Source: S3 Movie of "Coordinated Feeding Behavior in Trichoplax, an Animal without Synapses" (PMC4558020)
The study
The authors combine live imaging of whole animals and cells with electron microscopy to examine how Trichoplax adhaerens, a small flat marine animal with six cell types and no synapses, behaves around microalgae, and what its cell types do.

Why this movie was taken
It follows lipophil cells, a granule-packed cell type of the ventral epithelium, in a live animal (Grell strain) that has paused over a clump of algae (Rhodamonas salina is the culture food) and debris. Lysotracker Red stains lipophil granules, which show in both channels and so look like orange spheres: large ventral ones (about 3 µm) and smaller, deeper ones. FM1-43 (green) is in the seawater and stains material exposed to it. Algae and debris look green-yellow. Single panel, single focal plane near the ventral surface, spinning disk confocal (488 and 561 nm). The channels are taken one after the other, so anything moving fast can appear as separate red and green images. Frames are about 61.5 ms apart; the printed clock runs from 32.059 to 35.506 s. Field 180 x 180 µm; no scale bar.

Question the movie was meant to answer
What, if anything, do the lipophil granules do while the animal is over algae, when, and where relative to the algae?

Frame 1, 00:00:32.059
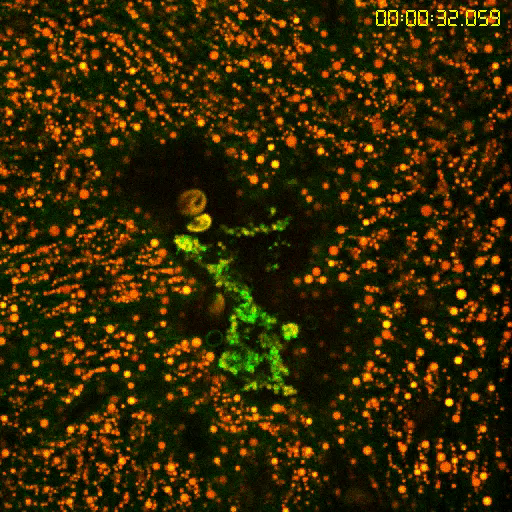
The animal is a thin sheet of cells that digests food outside its body, in the narrow space between its ventral epithelium and the substrate. Ciliated epithelial cells carry it over the surface, and gland and lipophil cells sit among them. A lipophil cell packs its deeper cytoplasm with small granules and holds one large granule close to the ventral membrane, a position suited to secretion. LysoTracker accumulates in acidic compartments, so its signal suggests acidic contents, while FM1-43 in the seawater marks membrane and material exposed outside. The test is whether the large granules discharge, and whether they do so near algae.

For now the granules look intact: large LysoTracker-filled spheres are scattered through the epithelium among strings of smaller ones. The food lies in the middle, as FM1-43-stained debris and a few rounded bodies about 10 µm across, probably algae, whose curved bright bands could be chloroplasts. Few granules are in focus immediately around it. The epithelium there may arch out of the focal plane, or its granules may already be spent. A faint FM1-43 ring, about 6 µm wide, lies beside the clump; it could be a vesicle or the remnant of an earlier release. One frame cannot show secretion.

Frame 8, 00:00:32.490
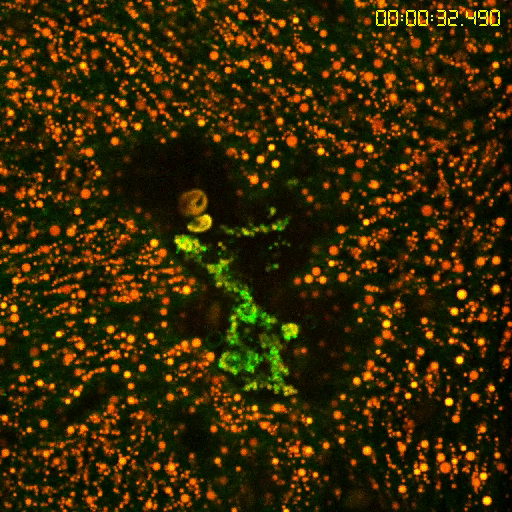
The lipophil cells are still holding their secretion. Around the clump, the large ventral granules can be matched one to one across these 0.43 s, and none loses its LysoTracker signal. The epithelium also stays almost in place, shifting by only a fraction of a micron near the food, which fits a paused animal.

The paired algae lie as still as the tissue, and the curved band in the upper one keeps its shape. The movement is in the elongated body beside the debris. It shifts by about 2 µm, swings its long axis by roughly 15°, and falls to about half its brightness, mostly between 32.24 and 32.43 s. Large granules nearby stay equally bright, so the focal plane has not drifted; the body has moved by itself, and is probably a third live alga stirred by its own flagella or by ventral cilia. No burst or spreading contents appear, which argues against lysis. The neighbouring FM1-43 ring dims by about a quarter without expanding, so it may be sinking out of focus or dispersing, and its origin remains unknown. Proximity to algae has not yet triggered visible release here.

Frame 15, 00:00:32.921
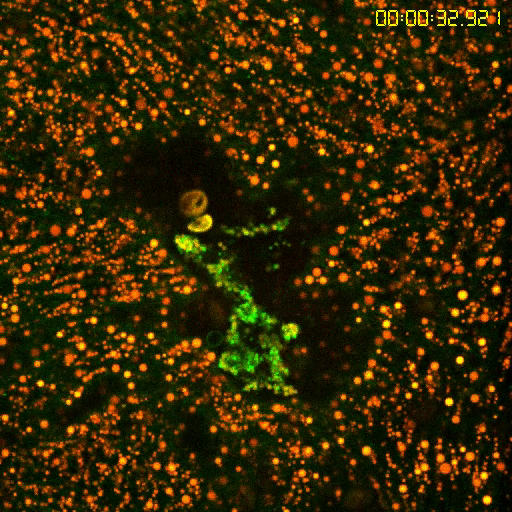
The lipophil cells still show no release. The large granules beside the food and farther out keep their LysoTracker signal and relative positions, shifting together by only about 0.4 µm or less, so the paused epithelium is moving slightly as a sheet. Nearly a second has now passed with algae underneath and no visible discharge, so if food triggers secretion, proximity alone does not trigger it at once.

Beside the debris, dim, blurred granules persist in the sparse zone. Some lipophil cells there still hold acidic granules, probably above the focal plane, which favours arching over widespread depletion.

The FM1-43 ring next to the debris has not dispersed; it remains about the same size and no fainter, so its earlier dimming was probably a small change in its own depth. A fainter ring on the opposite side of the debris becomes hard to find, but no granule is seen giving rise to either. The paired algae stay still, with no sign of lysis. The elongated body stays dim but turns by roughly another 10–15°, as a live alga would.

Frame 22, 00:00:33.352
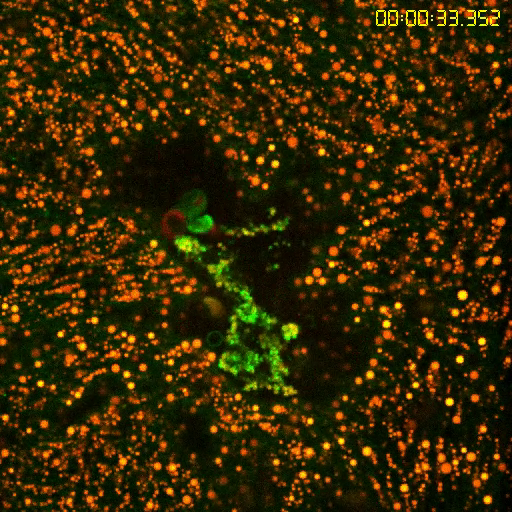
The algae break from rest while the lipophil cells keep theirs. For most of this interval the two paired algae lie still, then both jolt within the last frame: their 488 nm images lie near the old positions, but the 561 nm channel shows a ring several microns away, beside the debris, and a faint smear on the other side. They therefore moved between the two exposures, so this is displacement, not a change in staining. The adjacent debris stays put, arguing against a general current or epithelial contraction. The push was probably local: flagella, ventral cilia or ejectisomes, the explosive organelles by which cryptophytes can jerk themselves. No lysis is evident.

No large granule nearby visibly loses its LysoTracker signal, so I see no discharge preceding the jolt, although release outside the focal plane remains possible. The elongated body beside the debris brightens about twofold within two frames, near 33.1 s, while granules beside it stay unchanged. It has again moved by itself, as a live alga would; its return argues against lysis as the cause of the earlier dimming.

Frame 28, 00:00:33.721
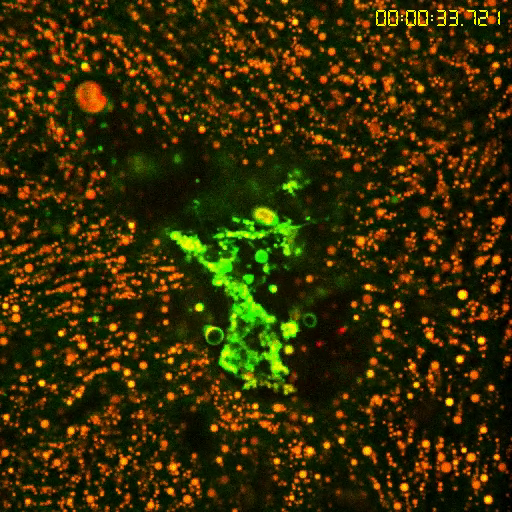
Lipophil cells around the food now secrete, within about a quarter second and only locally. Large granules beside the jolted algae shift about one frame after the jolt. From 33.536 s the discharge shows directly: at least six spots, about 4–16 µm from the debris, carry LysoTracker in one frame and bright FM1-43 in the next, and most then lose LysoTracker. Several first show only at 561 nm, so they moved into focus between exposures, as if carried ventrally. The swap is expected when an acidic granule opens to dyed seawater. It starts near the jolted algae and follows on both sides of the debris; two granules open in the gap where the elongated body lay until about 33.5 s. Distant granules stay matched, arguing against a general focus change or bleaching.

FM1-43 rises along the debris in the same order, from 33.475 s at the algal end to 33.72 s at the far end about 50 µm away, with a faint haze and new spheres about 4 µm across. Discharged contents probably coat the food. One discharged granule lands against the FM1-43 ring, which then brightens about threefold.

The jolt came about one frame before visible granule movement, so release just outside focus could have been the push. One alga ends about 50 µm away, now filled with 561 nm signal; reorientation or pigment leaking from its chloroplast could explain that, so lysis remains unproven.

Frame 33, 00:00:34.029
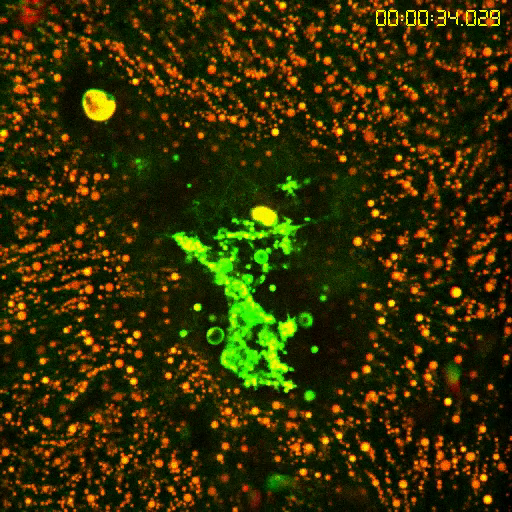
Lipophil cells are still discharging, now toward the end of the clump farthest from the first release. Beside the debris, a spot seen at 561 nm but not 488 nm at 33.721 shows both signals one frame later, then mainly FM1-43, as a sphere 2–3 µm across. Another, seen only at 561 nm at 33.782, becomes an FM1-43 sphere of about 3.5 µm. These repeat the swap seen at the start of the burst, and the contents apparently persist as globules. Large granules about 30–50 µm from the debris jerk between exposures at 33.782 but keep LysoTracker in the next frames, so movement reaches farther than visible release.

The epithelium now draws in by 2–3 µm from most sides while the debris stays fixed. The cleared zone widens, and strings of small granules fade too, so the sheet is probably lifting out of focus there rather than discharging everything; in other animals the tissue around a discharging lipophil cell moves away from the substrate (PMC12013895).

Both algae have stopped and fill with signal in both channels. This strengthens the case for lysis: probably FM1-43 enters through damaged membranes, or pigment fluorescence changes as chloroplasts break down. Other bodies, probably algae, now dart through the outlying field.

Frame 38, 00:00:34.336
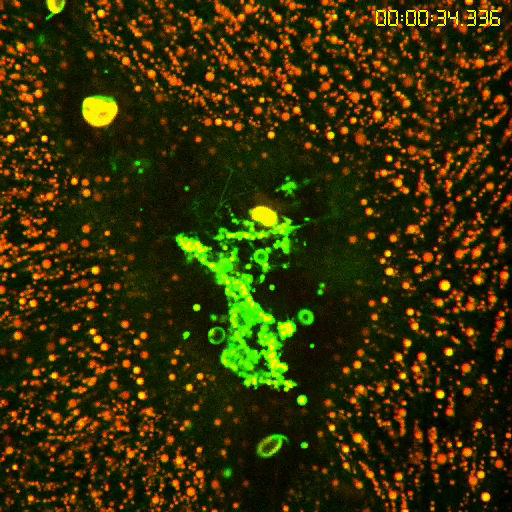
Lipophil cells probably secrete at a second site, where another alga arrives. One darts under the outlying epithelium, is still smeared between exposures at 34.152, then lies motionless by 34.275 with an FM1-43 outline and a short tail, perhaps a flagellum or trapped thread. From 34.213, large granules between it and the debris thin out, and FM1-43 spheres appear beside it. Small granules fade too, so tissue lifting out of focus accounts for some of the loss. A similar gap opens beside another alga at the field's edge. In contrast, large granules on the side without a newly stopped alga keep their LysoTracker signal.

The epithelium also draws inward by up to about 4 µm from several sides while the debris stays still, probably by contracting or arching over the food.

The two earlier algae remain arrested. The far one broadens and fills, and a faint 561 nm halo beside the nearer could be leaking phycoerythrin, which would favour lysis.

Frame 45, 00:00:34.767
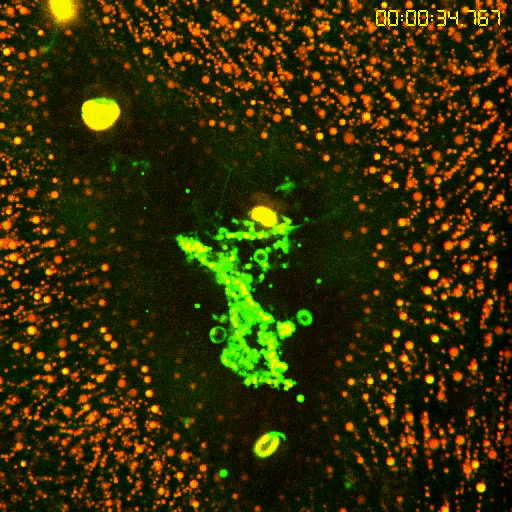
The secretory burst has largely ended, and its probable targets are now breaking down. The alga that stopped most recently changes from an FM1-43 outline to a brighter body filling in both channels, mainly after 34.5 s. The one at the field's edge is ahead of it: outlined at the start of this interval, it is filled by about 34.5 s and then gains a diffuse glow. This repeats the sequence in the first two algae: arrest, then filling within tenths of a second. The far alga has also widened, from about 12 to 14 µm long since it filled. In other recordings algae near discharged granules swell and stain with FM1-43 as they lyse, within about 2 s (PMC12013895). That makes lysis by secreted material more likely, although saturation and focus could exaggerate the glow and the widening.

Most lipophil cells outside the cleared zone keep their large granules, which can be followed one by one, so release remains local. Many FM1-43 spheres persist, while some drift or fade. One large sphere that appeared during the burst dims at its centre into a ring, like those present before it, so those may be remnants of earlier discharges.

The epithelium keeps closing in. Granules on both flanks move about 4–5 µm toward the food while the debris stays fixed, and those at the margin blur and dim. The sheet is therefore probably contracting and arching into a pocket, which could confine released contents for digestion; much of the recent clearing is lost focus, not secretion.

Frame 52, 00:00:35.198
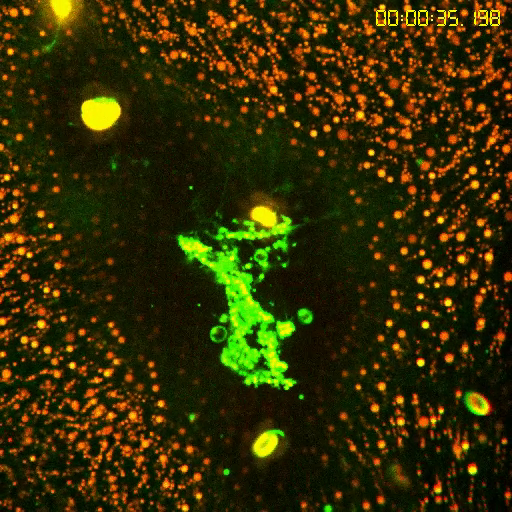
The lipophil cells stay mostly quiet, while a new alga sets up another test of their response. It comes into view under the outlying epithelium at about 35.07 s, smeared at 561 nm, and by 35.198 has an FM1-43 outline with only a slight offset between channels, so it is slowing or nearly stopped. Neighbouring large granules still hold LysoTracker and the alga has not filled, so neither release nor lysis is visible about 0.1 s after arrival. A second, blurred body appears nearby.

Earlier algae keep deteriorating without moving: the most recently filled one gains a diffuse halo, consistent with leaking pigment, though glare could contribute. Several FM1-43 spheres shrink or fade, so secreted material may be dissolving or leaving focus.

The epithelium still slides around the fixed debris, but unevenly: granules move about 6 µm on the flank nearest the new arrival and 2–3 µm elsewhere. I called this a uniform closing-in; it is probably contraction plus some sliding of the sheet.

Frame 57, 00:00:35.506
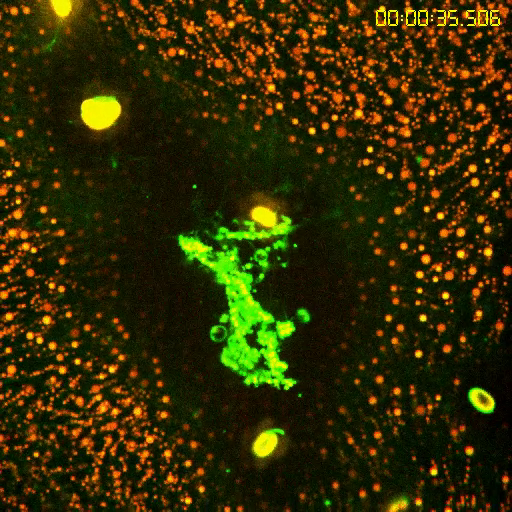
The lipophil cells remain mostly quiet, even beside the newly arrived alga. It stops by 35.259 s and its FM1-43 rim brightens, but its centre stays dark for the next quarter second. Large neighbouring granules keep LysoTracker, although some dim with the smaller ones, so lost focus is likelier than discharge. Arrest therefore does not by itself show release or lysis, though release may lie outside focus and filling may need longer. The second body sharpens and moves about 10 µm toward the field's edge, so it is not immobilised.

The earlier algae stay put, and the one below the debris fills a little further, consistent with continuing breakdown. Several outlying FM1-43 spheres fade, dispersing or leaving focus.

Both flanks slide the same way past the fixed debris by about 2–3 µm. Tissue near the second body moves about 6 µm, slowing, while the far side moves only about 1 µm, so the sheet is sliding and shortening together. Visible discharge thus remains a brief, local burst near algae, not a continuous response.

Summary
Trichoplax digests food outside its body, beneath its ventral epithelium, where lipophil cells hold large acidic granules near the surface. From 32.059 to about 33.29 s those granules stayed intact around the food, although a third body beside the debris, probably an alga, turned and shifted. The two paired algae jolted at about 33.35 s. Nearby granules began to shift about one frame later, and from 33.536 s several spots beside the clump swapped LysoTracker for FM1-43, as expected when granules open to dyed seawater. FM1-43 rose along the debris from the algal end (33.475 s) to the far end (33.72 s), and FM1-43 spheres appeared; two more swaps followed by 34.029 s. The displaced algae stopped and filled with signal, probably lysing. A second site probably discharged from about 34.21 s, beside another arrested alga, which filled mainly after 34.5 s; one at the field's edge had filled by then. Visible discharge had mostly ended by 34.767 s. From about 33.72 s the epithelium drew in several microns past the fixed debris, probably contracting, sliding and arching into a pocket that could hold secreted contents, like the feeding pocket described in other animals (PMC12013895). An alga arriving at 35.07 s stopped but had not filled by 35.506 s.

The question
The movie largely answers this. Some large lipophil granules discharge in a brief burst, mainly 33.5–34.0 s, with a probable second release from 34.21 s. The strongest evidence is the swap of LysoTracker for FM1-43 at the same place in at least eight spots, six of them by 33.721 s, all within about 16 µm of the debris. Another study cites release within 15 µm of an alga (PMC6737977). Most distant granules keep LysoTracker, and some jerk without losing it (33.782 s). Over a second of quiet with algae present (32.059, 32.921 s) means proximity alone is not an immediate trigger. Tissue lifting out of the single focal plane accounts for much of the later clearing, so granules cannot be counted. Lysis by their contents is an inference from timing here, supported by other recordings.

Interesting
1. The algae jolted about one frame before granules visibly moved, and FM1-43 gain then ran about 50 µm along the debris in a quarter second. Algal movement or ejectisomes might trigger release, or release outside focus might have pushed the algae; the spread could be mechanical or signalled between cells. I am unsure. Faster volumetric imaging, with immobilised algae or inert beads as prey, would separate these.

2. Four algae stopped and then filled in both channels, some with 561 nm halos, yet the last arrival stopped without filling for about a quarter second. The recording may simply end too soon, since lysis elsewhere takes up to about 2 s after release (PMC12013895); or arrest and membrane breakdown are separate steps, or this alga escaped a sufficient dose. Lysis of the four is likely, the separation tentative. A membrane-impermeant viability dye, phycoerythrin emission spectra and longer recording would test it.

3. FM1-43 spheres persisted for tenths of a second or longer; some shrank or faded, and one large one hollowed into a ring like those present before the burst. Granule contents may be lipid-rich or cohesive, keeping lytic material concentrated near prey. I am confident that the spots that swapped signals are discharged contents; dissolution, and the origin of the rings, are uncertain because depth changes. Lipid dyes, z-stacks and electron microscopy after rapid freezing could test this.

